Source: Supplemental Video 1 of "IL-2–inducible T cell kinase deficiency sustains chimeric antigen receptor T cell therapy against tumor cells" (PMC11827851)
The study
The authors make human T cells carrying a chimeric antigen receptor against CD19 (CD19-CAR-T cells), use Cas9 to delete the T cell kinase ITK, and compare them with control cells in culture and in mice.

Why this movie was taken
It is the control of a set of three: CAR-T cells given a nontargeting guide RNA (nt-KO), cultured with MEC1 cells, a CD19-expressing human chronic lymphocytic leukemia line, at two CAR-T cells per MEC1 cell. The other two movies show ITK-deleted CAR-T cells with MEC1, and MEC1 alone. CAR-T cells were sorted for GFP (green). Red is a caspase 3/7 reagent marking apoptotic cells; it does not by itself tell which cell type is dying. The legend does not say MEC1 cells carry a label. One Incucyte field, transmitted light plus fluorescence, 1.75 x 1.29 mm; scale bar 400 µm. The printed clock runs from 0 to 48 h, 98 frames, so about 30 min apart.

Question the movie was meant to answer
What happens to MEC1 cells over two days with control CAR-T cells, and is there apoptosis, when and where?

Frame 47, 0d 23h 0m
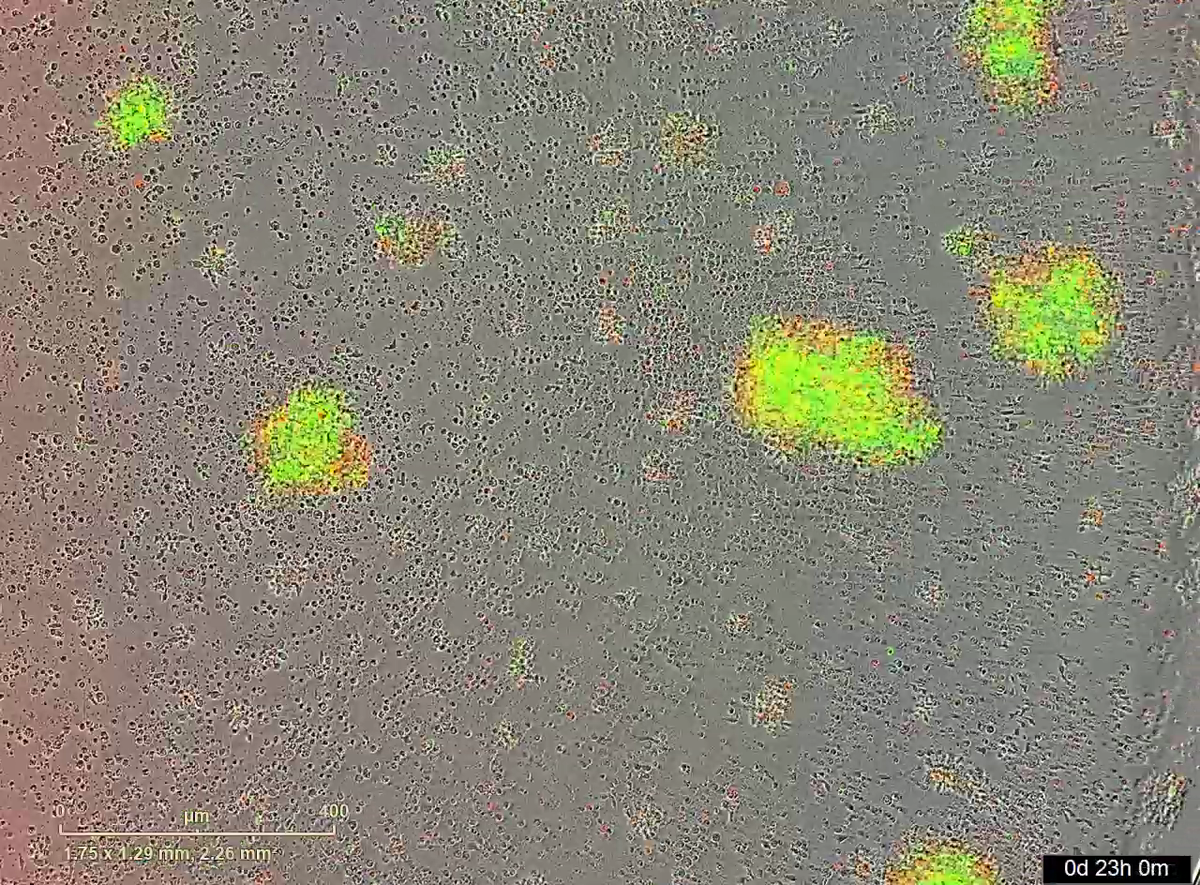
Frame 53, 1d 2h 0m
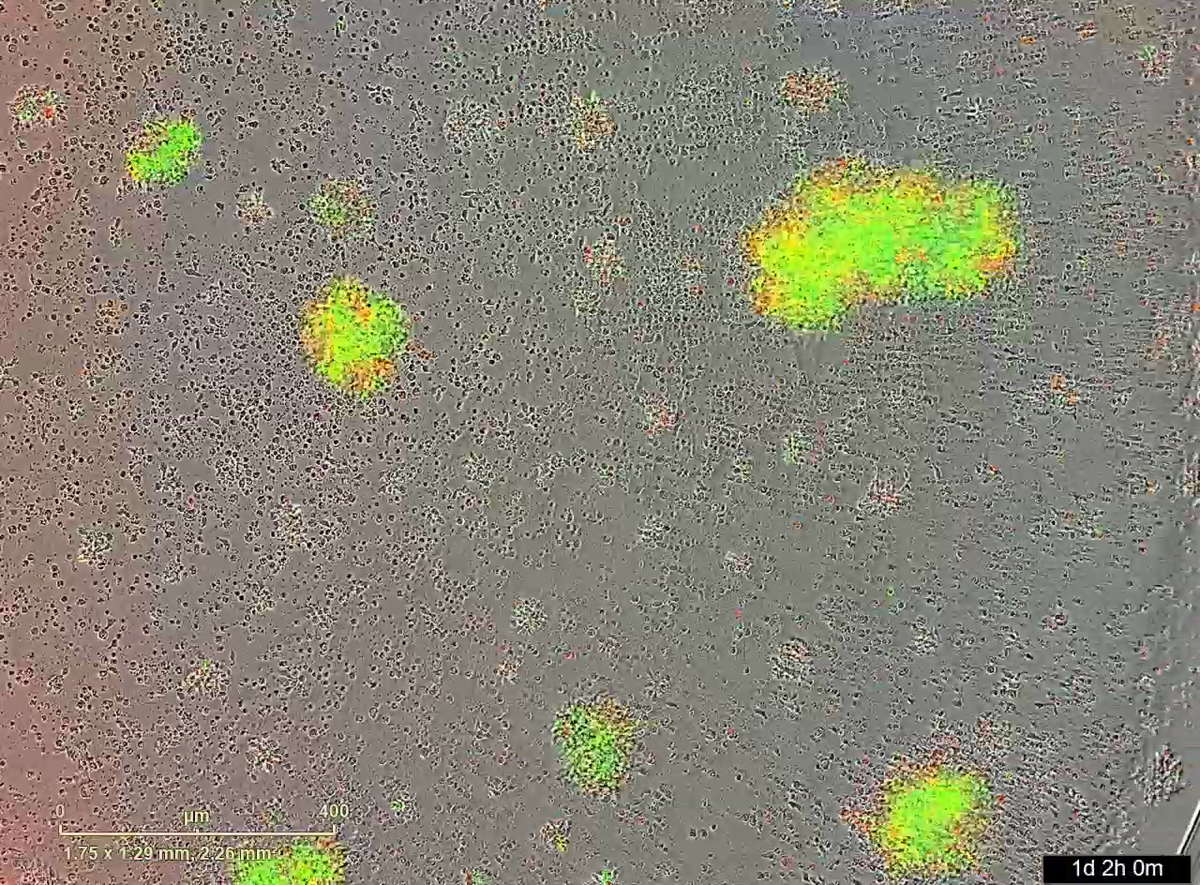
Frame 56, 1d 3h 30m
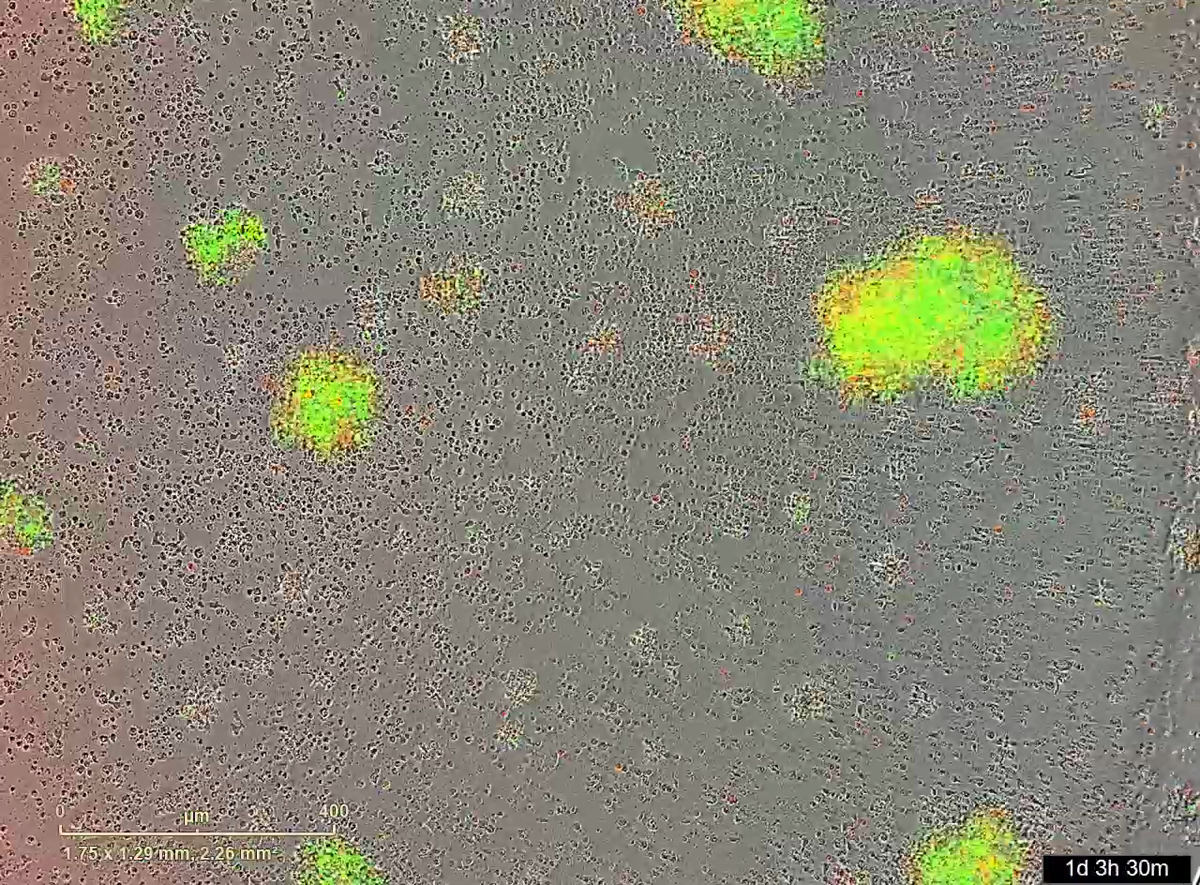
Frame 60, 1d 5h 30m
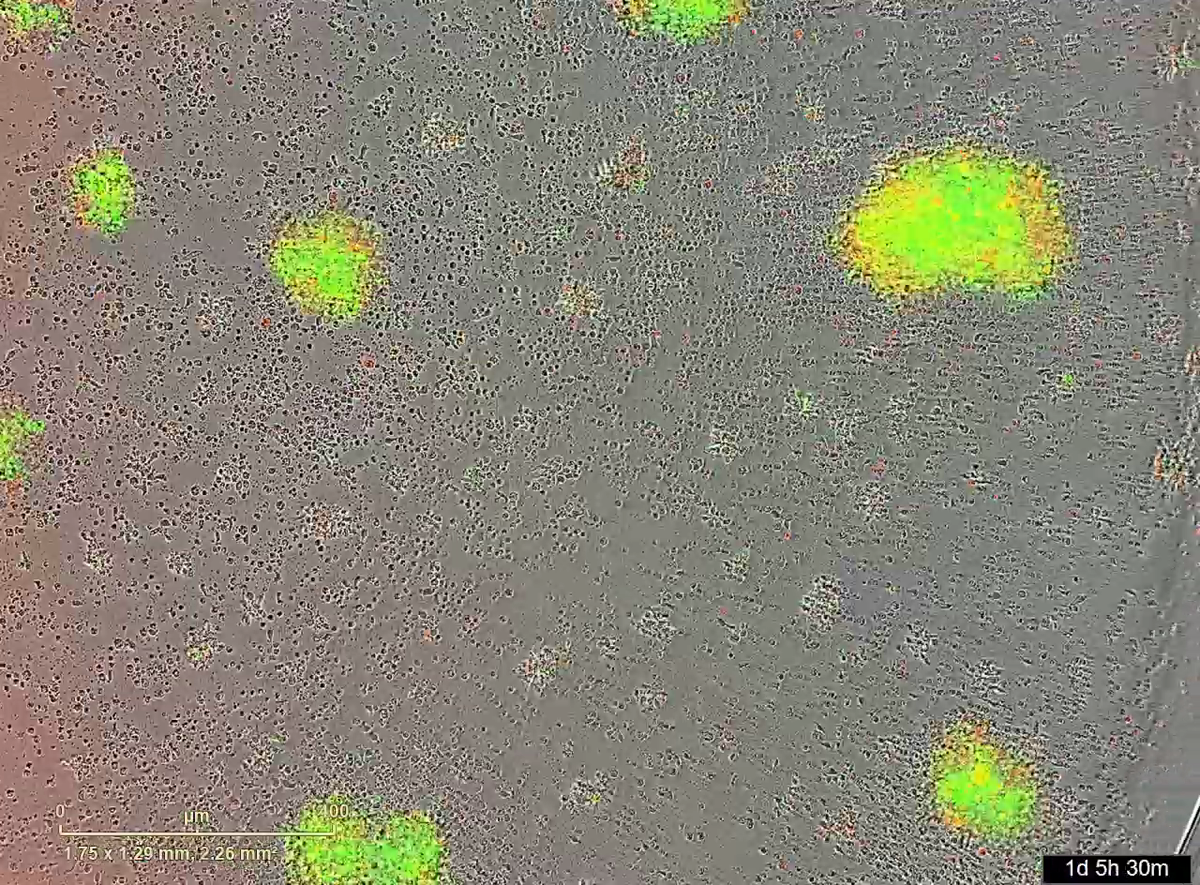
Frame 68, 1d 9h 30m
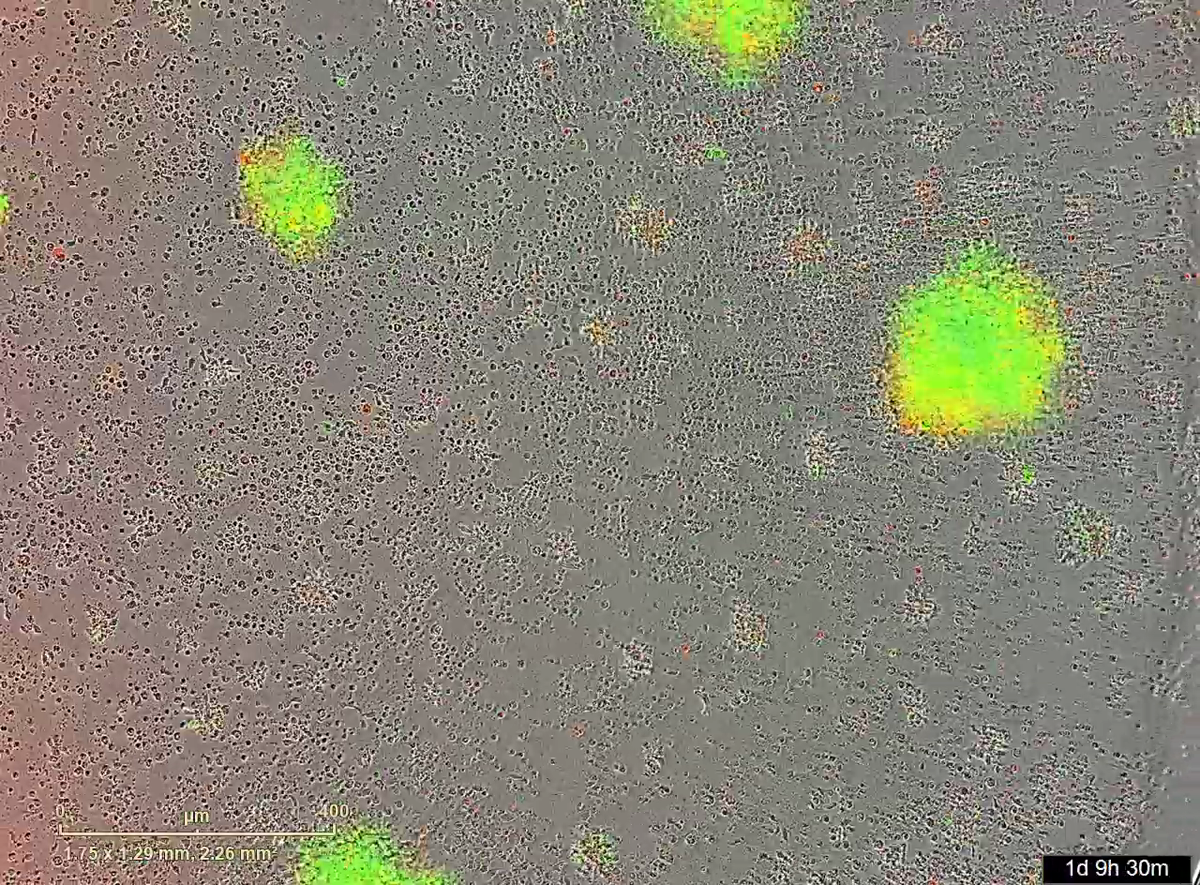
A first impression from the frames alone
The fused mass keeps a caspase-rich and a caspase-poor side for hours, as if the two parent clusters round up without mixing. Seen: before contact (frames 47-50) the central cluster has strong caspase 3/7 signal throughout, while the right-hand cluster has a GFP-rich interior with weaker caspase signal. After fusion the side derived from the central cluster stays caspase-rich (frames 53-56). A caspase-rich lower-left side and a GFP-dominated upper side remain through about frames 66-70, although the outline has gone from elongated to compact. Inference: the outline relaxes within hours while cells keep their neighbours, so rounding is not evidence of mixing. Part of the later fall in caspase signal may come from fusion with a caspase-poor partner (dilution or covering) and not only from fewer new deaths. The notes do not consider this. Alternatives are tilting, uneven thickness, newly captured dying cells on one side, or the uneven red background.

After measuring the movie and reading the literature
Fused cell clump's red side is not lasting
In the one fused clump of CAR-T and leukemia cells described, the end nearer the redder parent stays redder in the caspase signal for about three hours, then the difference mostly fades and a differently oriented one appears, so the movie does not show that the parents round up without mixing.

The first reader saw a large clump form from two smaller ones near 26 h and thought that a caspase-rich and a caspase-poor half persisted for hours, so that the clump rounded while cells kept their neighbours. The decisive test, marking the two parents' CAR-T cells differently, cannot be run on this movie. The substitute test went against the claim: of 8 real merges with unequal parents that could be followed, 3 showed the predicted redder end for the first 2.5 h and only 1 of those (ITK-deleted cells, weakly) kept it at 3-6 h; the reported mass did not.

The beginning is real. Just before contact the central cluster has a higher red-to-green display ratio than its partner, 0.76 against 0.63, a gap that was smaller in the previous two hours. After contact at frame 52 the left end is about 1.2 times redder, relative to green, than the right through frame 57, under every setting tried.

It mostly fades. At frames 58-65 the end-to-end ratio is 1.07, and at frames 60, 61 and 63 directional asymmetry is close to none. The red lower side at 66-70 comes afterwards, in another direction, as a green, caspase-poor protrusion appears on the upper edge. Against this reading, red alone remains stronger on the left in the gap and its direction drifts rather than jumps. Green is also brighter there, so thickness may contribute, but a slow turn is not excluded.

The pattern is also a poor parental boundary. At frames 52-54 the middle third, largely central-cluster material by area (inference), is about as caspase-poor as the partner. The red extreme is the far end, already red before contact. A strongly lopsided ITK-KO mass came from equal parents, and end ratios of 1.2 or more occur in 27% of 64 large-mass measurements here and 46% of 126 with ITK-deleted cells. The spatial map loses its correlation within about two hours, which could be mixing, turning or label turnover.

On dilution the reader is right in a small way: the ratio drops from 0.76 to 0.71 on joining, with red conserved (625 to 648). Most later decline occurs without a large fusion and in other clusters of both CAR-T movies; the methods say red finally disappears as cells die.

The paper uses the movies only to say killing is efficient; Figures 1, 3 and 4 and Supplemental Figure 1 show no clusters. The nearest opened work is two-colour coalescence of ovarian spheroids. I judge the finding a few hours of rim patchiness in one recently fused mass, with rounding without mixing untested.

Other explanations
A. Parents keep separate territories and round up without mixing for 7-9 h (about 10%). For: left end redder at 52-57; red-only direction drifts continuously; ITK-KO 78. Against: ratio difference mostly gone at 58-65, step in the wrong place, 7 of 8 merges do not keep the predicted sign in both windows. Not excluded: tilt could hide a seam.
B. Rapid mixing (about 10%). For: map correlation and asymmetry fall within about 2-3 h. Against: turning or label turnover would do the same; not demonstrated.
C. Uneven red field background alone (<5%). Background is flat where the mass sits (about 10-11 display units, rising only at the far left), local correction changes nothing, and asymmetry directions are not aligned over all clusters in this movie (resultant 0.06; 0.25 in ITK-KO).
D. Thickness or tilt alone (about 10%). Explains much of red-only asymmetry at 58-65, not the ratio at 53-57, unless green saturation or attenuation with depth differs between the ends (not testable).
E. Later caspase fall is dilution by the partner: a small part. It explains 0.76 to 0.71. The rest is field-wide: the ratio excluding the main mass falls 0.77 to 0.42 here and 0.75 to 0.38 in the ITK-KO field. The supplement says red finally disappears as cells die.

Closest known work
Nearest: PMC8358442 (opened, passages): GFP and RFP early ovarian spheroids coalesce within 24 h and admit cells; mature ones do not. Same: fusion of suspended aggregates, with the two-label design needed here. Differs: tumor cells, true labels, confocal.
PMC7387529 (opened, passages): spheroid fusion departs from a liquid-drop model and depends on matrix and migration. Same: fusion and rounding. Differs: stromal and epithelial cells, no caspase.
PMC11291893 (opened, passages): 4-1BB CAR-T cells form ICAM-1-dependent clusters; death is equal in clusters and single cells. Same: CAR-T clusters and death. Differs: no fusion or spatial map.
PMC7669268 (opened, passages): CTL and CAR-T swarming. Differs: no cluster fusion.
PMC9461702 (search result only): automated spheroid fusion kinetics.
Six searches found no paper on caspase territories through fusion of CAR-T/tumor clusters. What is left as new is only the descriptive time course of one mass, which establishes no mechanism.

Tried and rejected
A check returned no output and was redone at half resolution. A check crashed on its sixth merge; completed in a check. My first report followed only 8 of 14 listed merges; a check followed all 14 with an eye check, and showed that main 28 and 43 turn positive late and that the early imprint is not general. Map-correlation rotation tracking gave no consistent angle beyond 1 h, so turning cannot be corrected. Background tint, mask threshold, rim and local background do not make the result. Repeated frames: none between frames 40 and 79, where I checked (differences 27-40 grey levels). Green saturates in up to 16% of cluster pixels by about frame 70, so late core ratios are approximate; red hardly saturates. Dilution as the main cause of the later red fall was tested and rejected. Long-axis orientation is uncertain once a mass is round.

